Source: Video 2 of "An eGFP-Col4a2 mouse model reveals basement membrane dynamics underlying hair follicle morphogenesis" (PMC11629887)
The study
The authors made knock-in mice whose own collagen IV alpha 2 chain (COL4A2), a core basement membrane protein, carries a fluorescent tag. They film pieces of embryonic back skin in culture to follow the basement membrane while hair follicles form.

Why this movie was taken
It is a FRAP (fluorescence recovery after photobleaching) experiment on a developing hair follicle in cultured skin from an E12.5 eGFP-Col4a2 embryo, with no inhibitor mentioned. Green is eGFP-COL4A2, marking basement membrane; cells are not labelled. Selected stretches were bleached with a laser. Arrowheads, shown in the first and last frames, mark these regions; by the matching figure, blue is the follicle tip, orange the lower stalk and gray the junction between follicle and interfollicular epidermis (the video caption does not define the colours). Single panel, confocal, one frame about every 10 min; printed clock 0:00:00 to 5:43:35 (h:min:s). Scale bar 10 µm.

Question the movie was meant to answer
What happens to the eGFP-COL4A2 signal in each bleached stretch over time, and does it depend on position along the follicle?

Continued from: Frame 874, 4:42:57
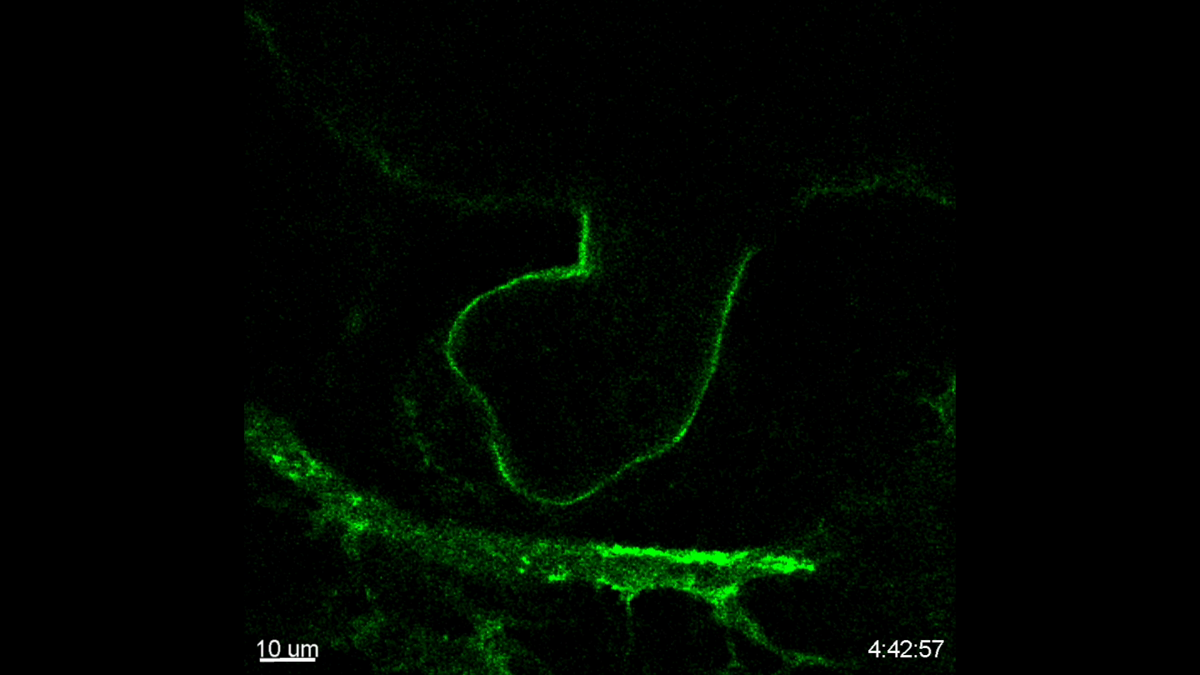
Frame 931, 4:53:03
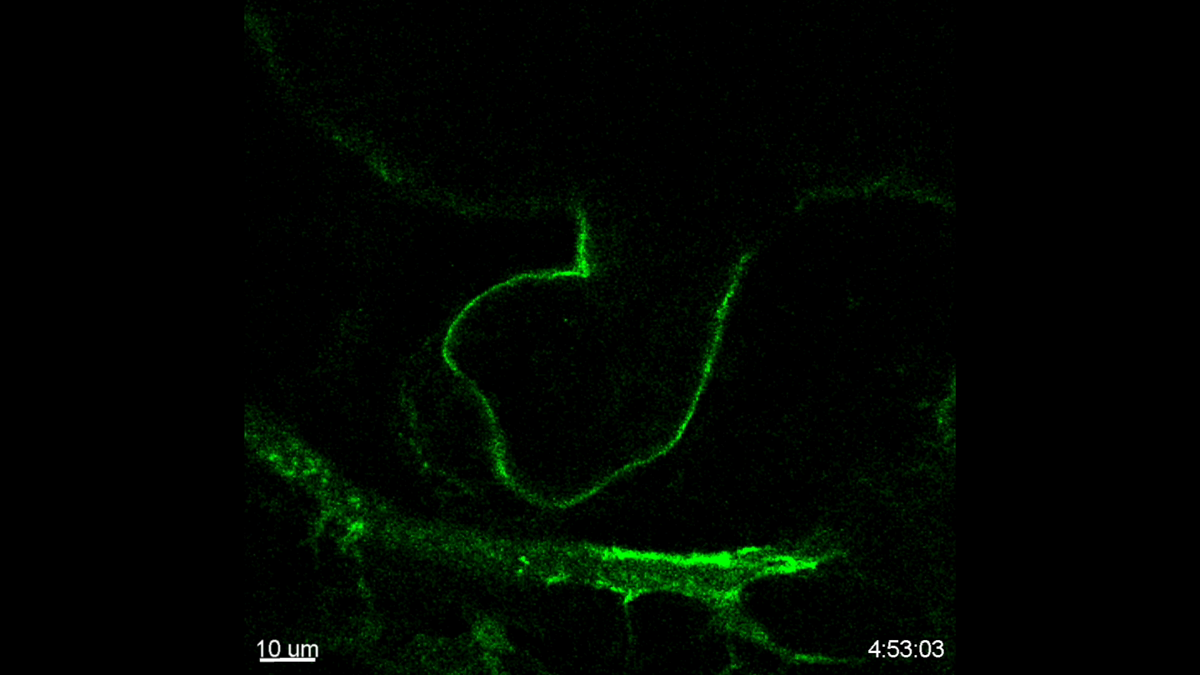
COL4A2 now rises at the lower stalk while the follicle barely changes shape over these ten minutes. The line across that bleached stretch becomes about half as bright again, and the tip line gains slightly, while the unbleached flank beside the lower stalk stays level. Further collagen IV incorporation is the likely reason, although the membrane at the tip's lowest point brightens too, so a sharper focus could contribute. The stalk flank moves only about half a micrometre inward, close to the drift of the whole bud, and the corner above the lower-stalk stretch softens a little. The recovered lines bend with older matrix without breaking.

The junction still carries only its very faint, broken line. Its gap has not measurably lengthened, so there is no sign of stretching.

In the dermis, the vessel-like structure's follicle-facing wall separates into distinct strands at its far end and a faint extension appears, probably through tilt rather than ten minutes of matrix deposition.

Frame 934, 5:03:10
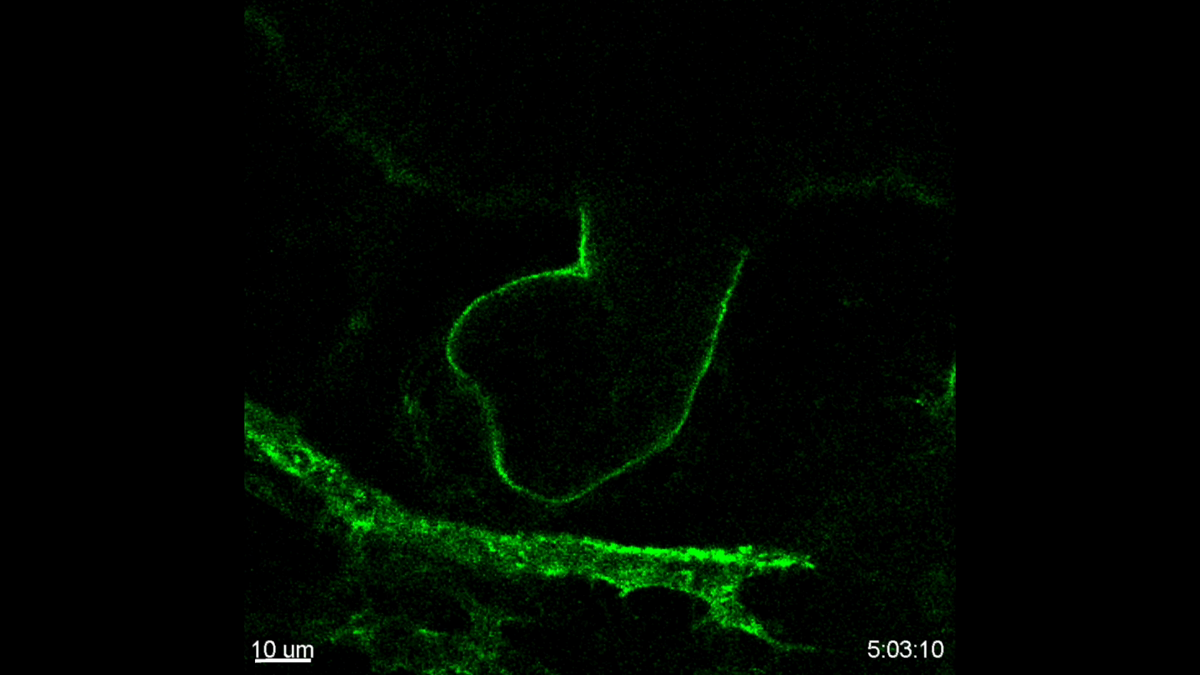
The basement membrane around the bud flexes more clearly now without breaking. The lower flank, its corner and the adjoining lower-stalk line all move about 1 µm inward, while the opposite side of the bud stays in place, so the bud narrows slightly on one side. The shallow inward bend along the lower stalk flattens into a nearly straight line. The sheet therefore shifts and unbends locally, probably as epithelial pressure or dermal resistance changes. The recovered tip and lower-stalk lines stay continuous and keep the brightness reached at 4:53. The unbleached flank is no dimmer, so the lower stalk's closer match to it does reflect recovery.

The junction keeps a very faint, broken line after five hours at an unchanged gap length, so the old network there is probably replaced very slowly.

In the dermis, COL4A2 signal strengthens along the far part of the vessel-like structure, while a thin side branch fades and the epidermal membrane dims. Opposite changes within ten minutes favour tilt or a focal shift over deposition or branch loss.

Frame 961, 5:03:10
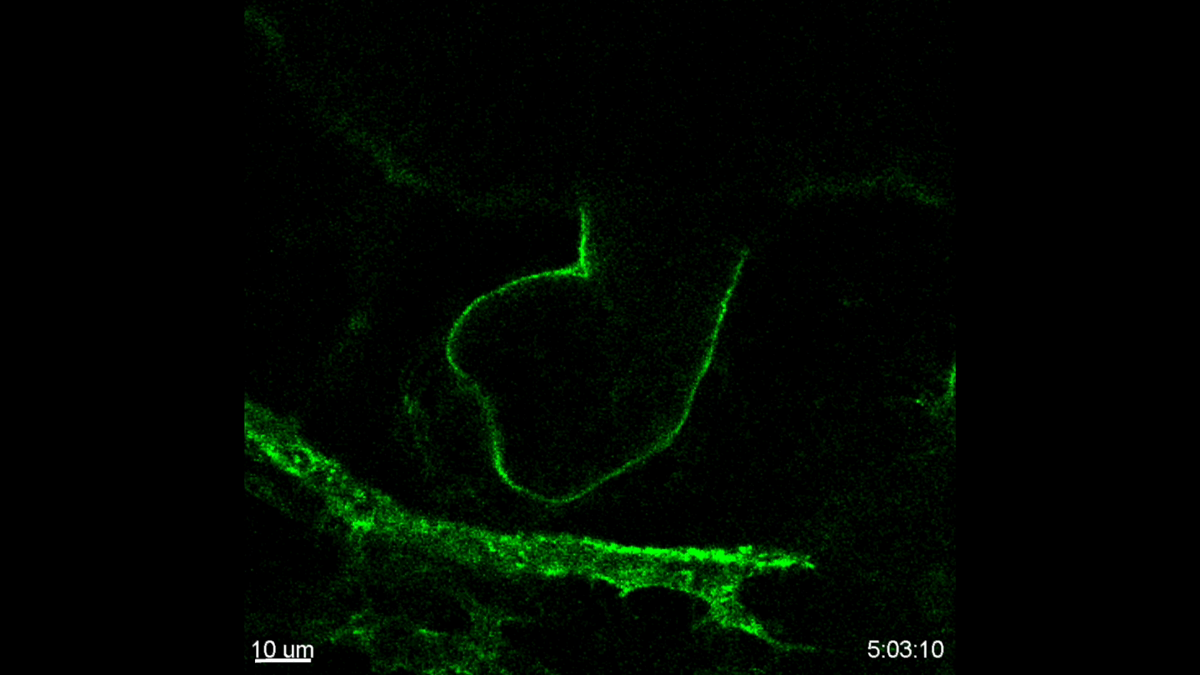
The follicle and its basement membrane have had no further time to act: the printed clock still reads 5:03:10 and the eGFP-COL4A2 pattern is the same, so this is one time point being held. The continuous tip and lower-stalk lines, and the very faint, broken line at the junction, therefore add no new evidence about how fast collagen IV is replaced at each site. The bud outline and the dermal vessel-like structure are unchanged too, so the flexing described up to this point has neither continued nor reversed here.

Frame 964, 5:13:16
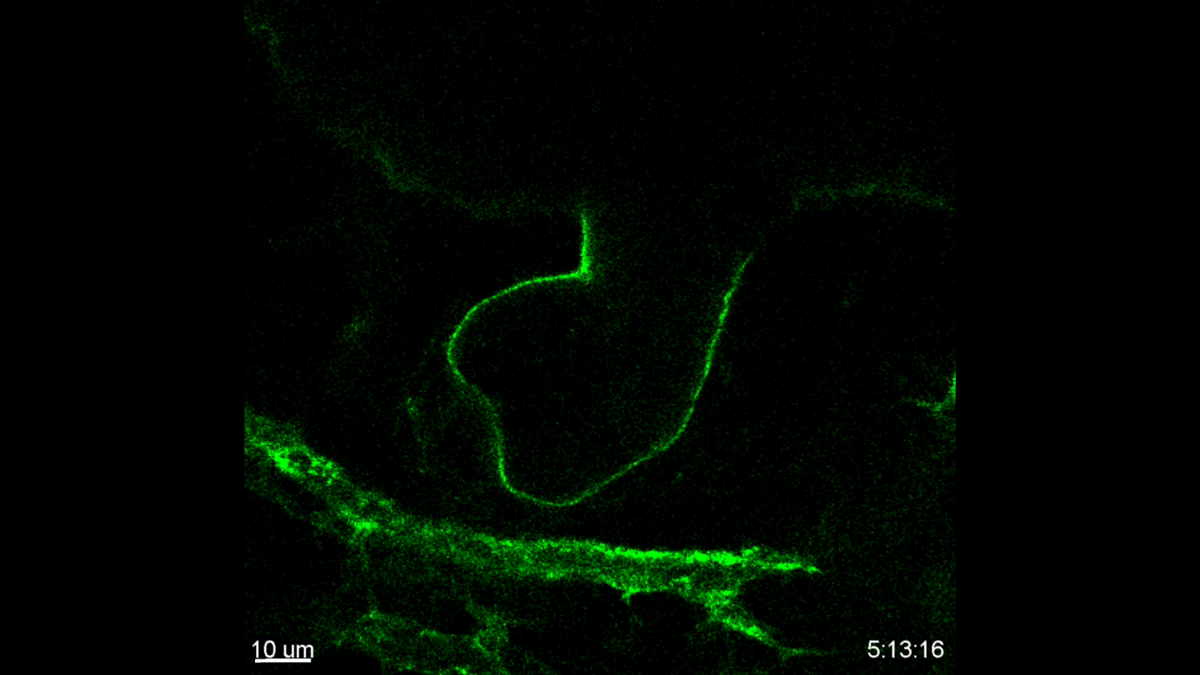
The basement membrane keeps flexing around the bud, and the recovered tip and lower-stalk stretches stay continuous with no convincing gain in COL4A2 over these ten minutes. The lower stalk, nearly straight ten minutes ago, bends slightly inward again, while the corner above it rounds off. The near end of the tip becomes a little more angular and its underside flatter. These bends are about 1 µm or less, so they fit small, reversible shifts in cell forces, though focus or tilt could account for part of them. The tip, neck and vessel-like structure all move slightly deeper, which argues against downgrowth.

The junction keeps its very faint, broken line. The flank's tapering end and the facing epidermal membrane shift in the same direction, so the gap keeps roughly its length and shows no stretching.

In the dermis, the middle of the vessel-like structure dims between its brighter walls and deeper strands become clearer, probably because a slightly different level is in section.

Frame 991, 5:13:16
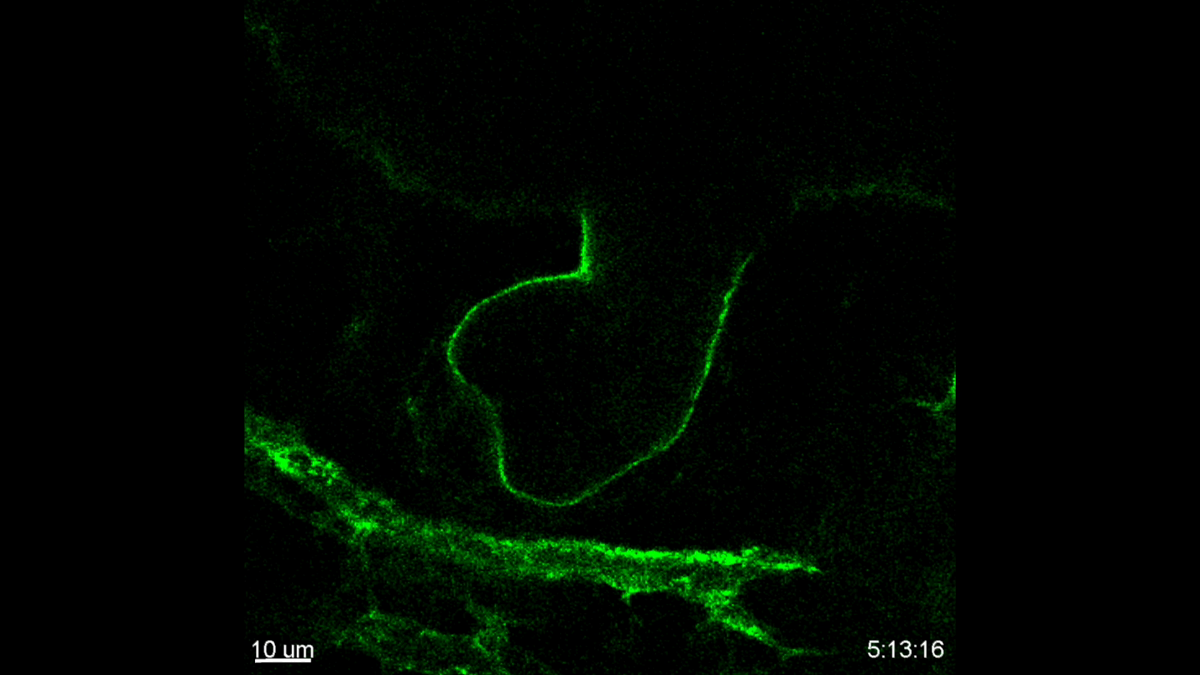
The follicle has had no further time to act: the printed clock still reads 5:13:16 and the eGFP-COL4A2 pattern is the same, so this is one time point being held. The continuous tip and lower-stalk lines and the very faint, broken line at the junction therefore add nothing new about how fast collagen IV is replaced at each site. The slight inward bend of the lower stalk, the bud outline and the dermal vessel-like structure are also unchanged, so the flexing seen up to this point has neither continued nor reversed here.

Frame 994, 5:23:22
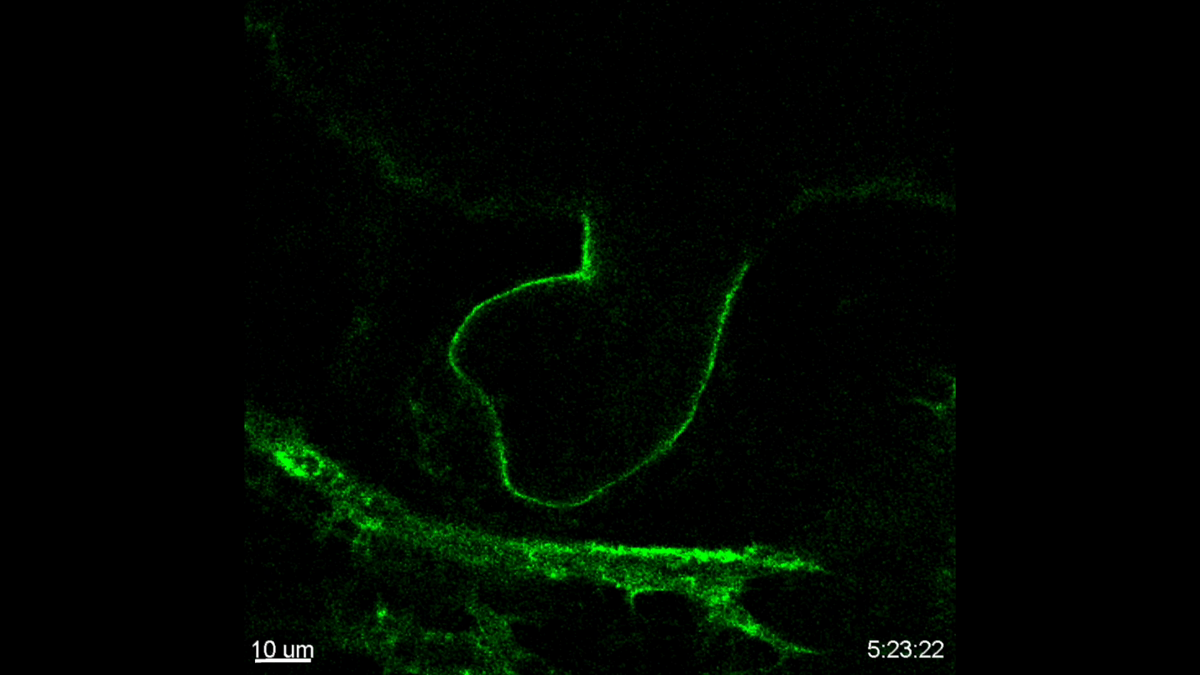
The follicle keeps flexing its basement membrane without breaking it, and COL4A2 shows no clear net gain at the tip or lower stalk over these ten minutes. The slight inward bend of the lower stalk flattens out, and its corner with the flank becomes a broad curve, so that bend was temporary. Cell forces probably shift there. The lower flank moves outward by up to about 1 µm, but the tip's underside and parts of the vessel-like structure move the same way. Much of this is therefore shared tissue movement rather than widening.

The indented side of the tip looks sharper at similar brightness, more likely from tilt than deposition. At the junction, a faint extension of the facing epidermal membrane reaches toward the flank. It is part of the very faint, broken line that already crossed the gap, so it fits slow incorporation with no clear gain in this step.

In the dermis, a thin side strand of the vessel-like structure loses its link to deeper matrix while a short spur becomes clearer. These opposite changes fit a new optical level.

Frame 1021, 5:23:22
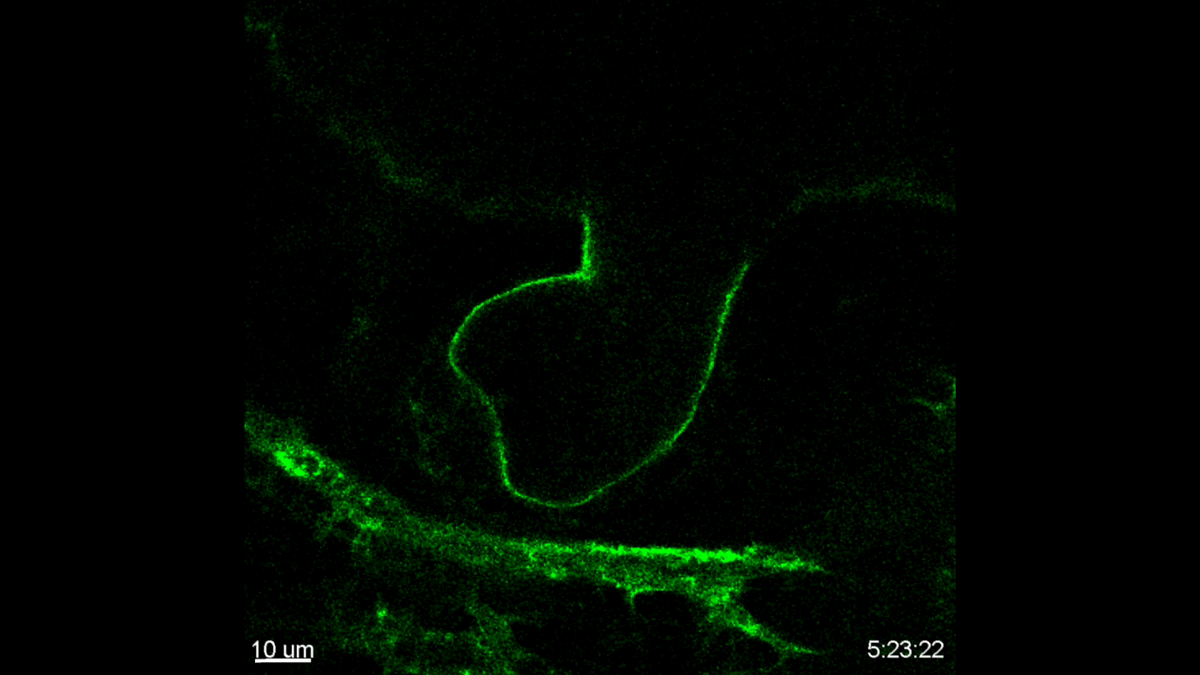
The follicle and its basement membrane have had no further time to act: the printed clock still reads 5:23:22 and the eGFP-COL4A2 pattern is the same, so this is one time point being held. The continuous tip and lower-stalk lines therefore say nothing new about how fast collagen IV is added there. The very faint, broken line across the junction, including the extension of the facing epidermal membrane toward the flank, has neither grown nor faded, so the hold cannot show how fast incorporation proceeds there. The broad curve at the lower-stalk corner, the sharper indented side of the tip and the dermal vessel-like structure are also unchanged, so the flexing seen up to this point has neither continued nor reversed here.

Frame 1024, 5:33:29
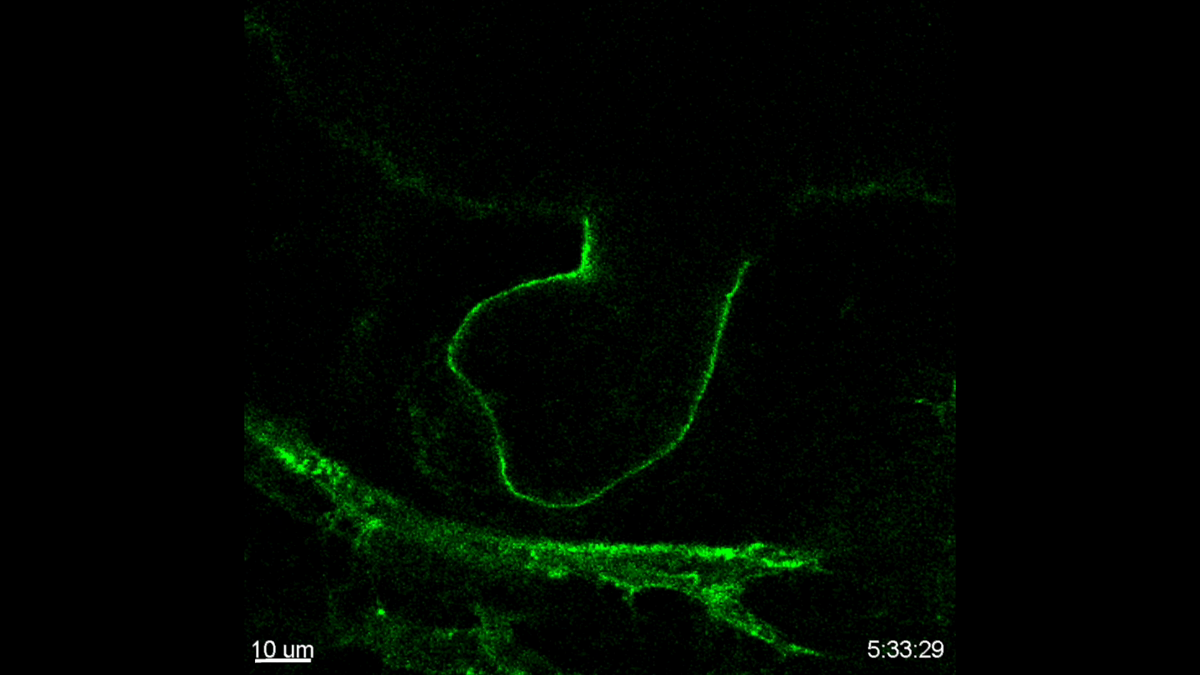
The follicle tightens the corner of its basement membrane below the flank again, while the recovered tip and lower-stalk stretches stay continuous with no clear gain in COL4A2. The broad curve between flank and lower stalk becomes a corner as the adjoining lower-stalk line moves outward by up to about 1 µm, while the lower flank above it barely moves. The opposite side and the tip's lowest point stay nearly in place, so this is local bending rather than shared drift, probably from a shift in epithelial pressure or dermal resistance. A small kink also sharpens near the flank's upper end, though a slight change in optical level could exaggerate it.

The junction keeps its very faint, broken line after five and a half hours. The extension of the facing epidermal membrane looks weaker, but the signal varies this much between time points, so it is not evidence of loss.

In the dermis, the vessel-like structure's follicle-facing wall becomes patchier while its deeper wall sharpens into a smooth arch, again more consistent with changed tilt than with matrix loss.

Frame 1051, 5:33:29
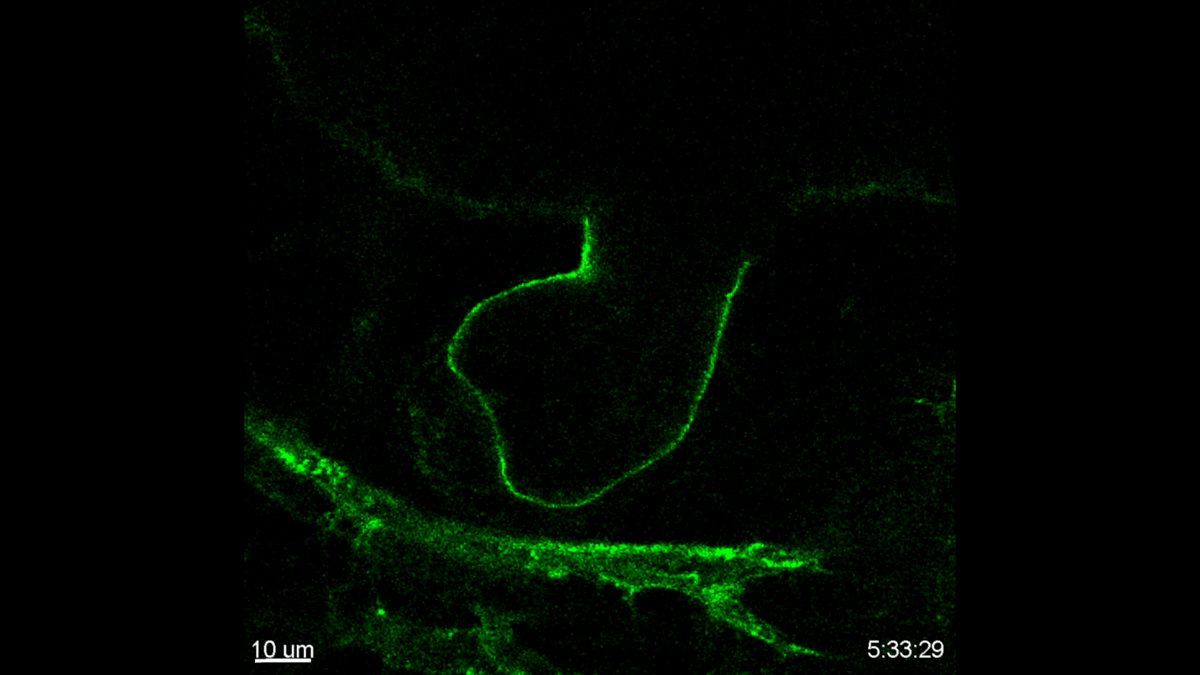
The follicle and its basement membrane have had no further time to act: the printed clock still reads 5:33:29 and the eGFP-COL4A2 pattern is the same, so this is one time point being held. The continuous tip and lower-stalk lines therefore add nothing new about how fast collagen IV is incorporated there, and the very faint, broken line at the junction gives no further test of how slowly its old network is being replaced. The corner between flank and lower stalk, the small kink near the flank's upper end and the dermal vessel-like structure are also unchanged, so the local bending seen up to this point has neither continued nor relaxed here.

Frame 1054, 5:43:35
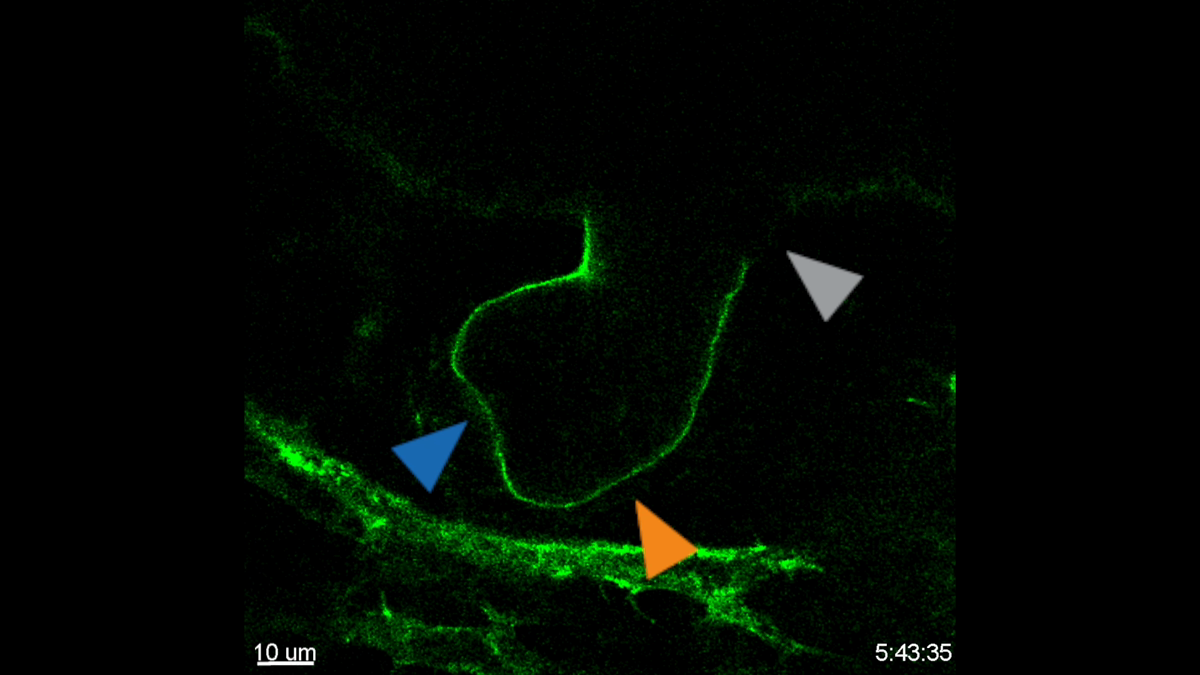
The follicle ends the movie with its basement membrane optically continuous at the tip and lower stalk but crossed only by a very faint, broken line at the junction, so COL4A2 recovery does depend on position. By these last hours the tip carries most of the signal of its unbleached neighbours and the lower stalk well over half. Both refilled along their length while their flanks stayed distinct, which fits local incorporation of new trimers, fastest at the tip. The junction line is only about a seventh as strong as the neighbouring epidermal membrane after 5 h 43 min, at roughly the original gap length. This argues against marked stretching and for slow replacement, though a small change in focal level could add to so weak a line.

In these last ten minutes the flank's small upper kink smooths out and its corner with the lower stalk softens, fitting reversible flexing. The bulge above the tip stretch moves inward by about 1 µm. The tip line looks broader without losing total signal, probably through tilt.

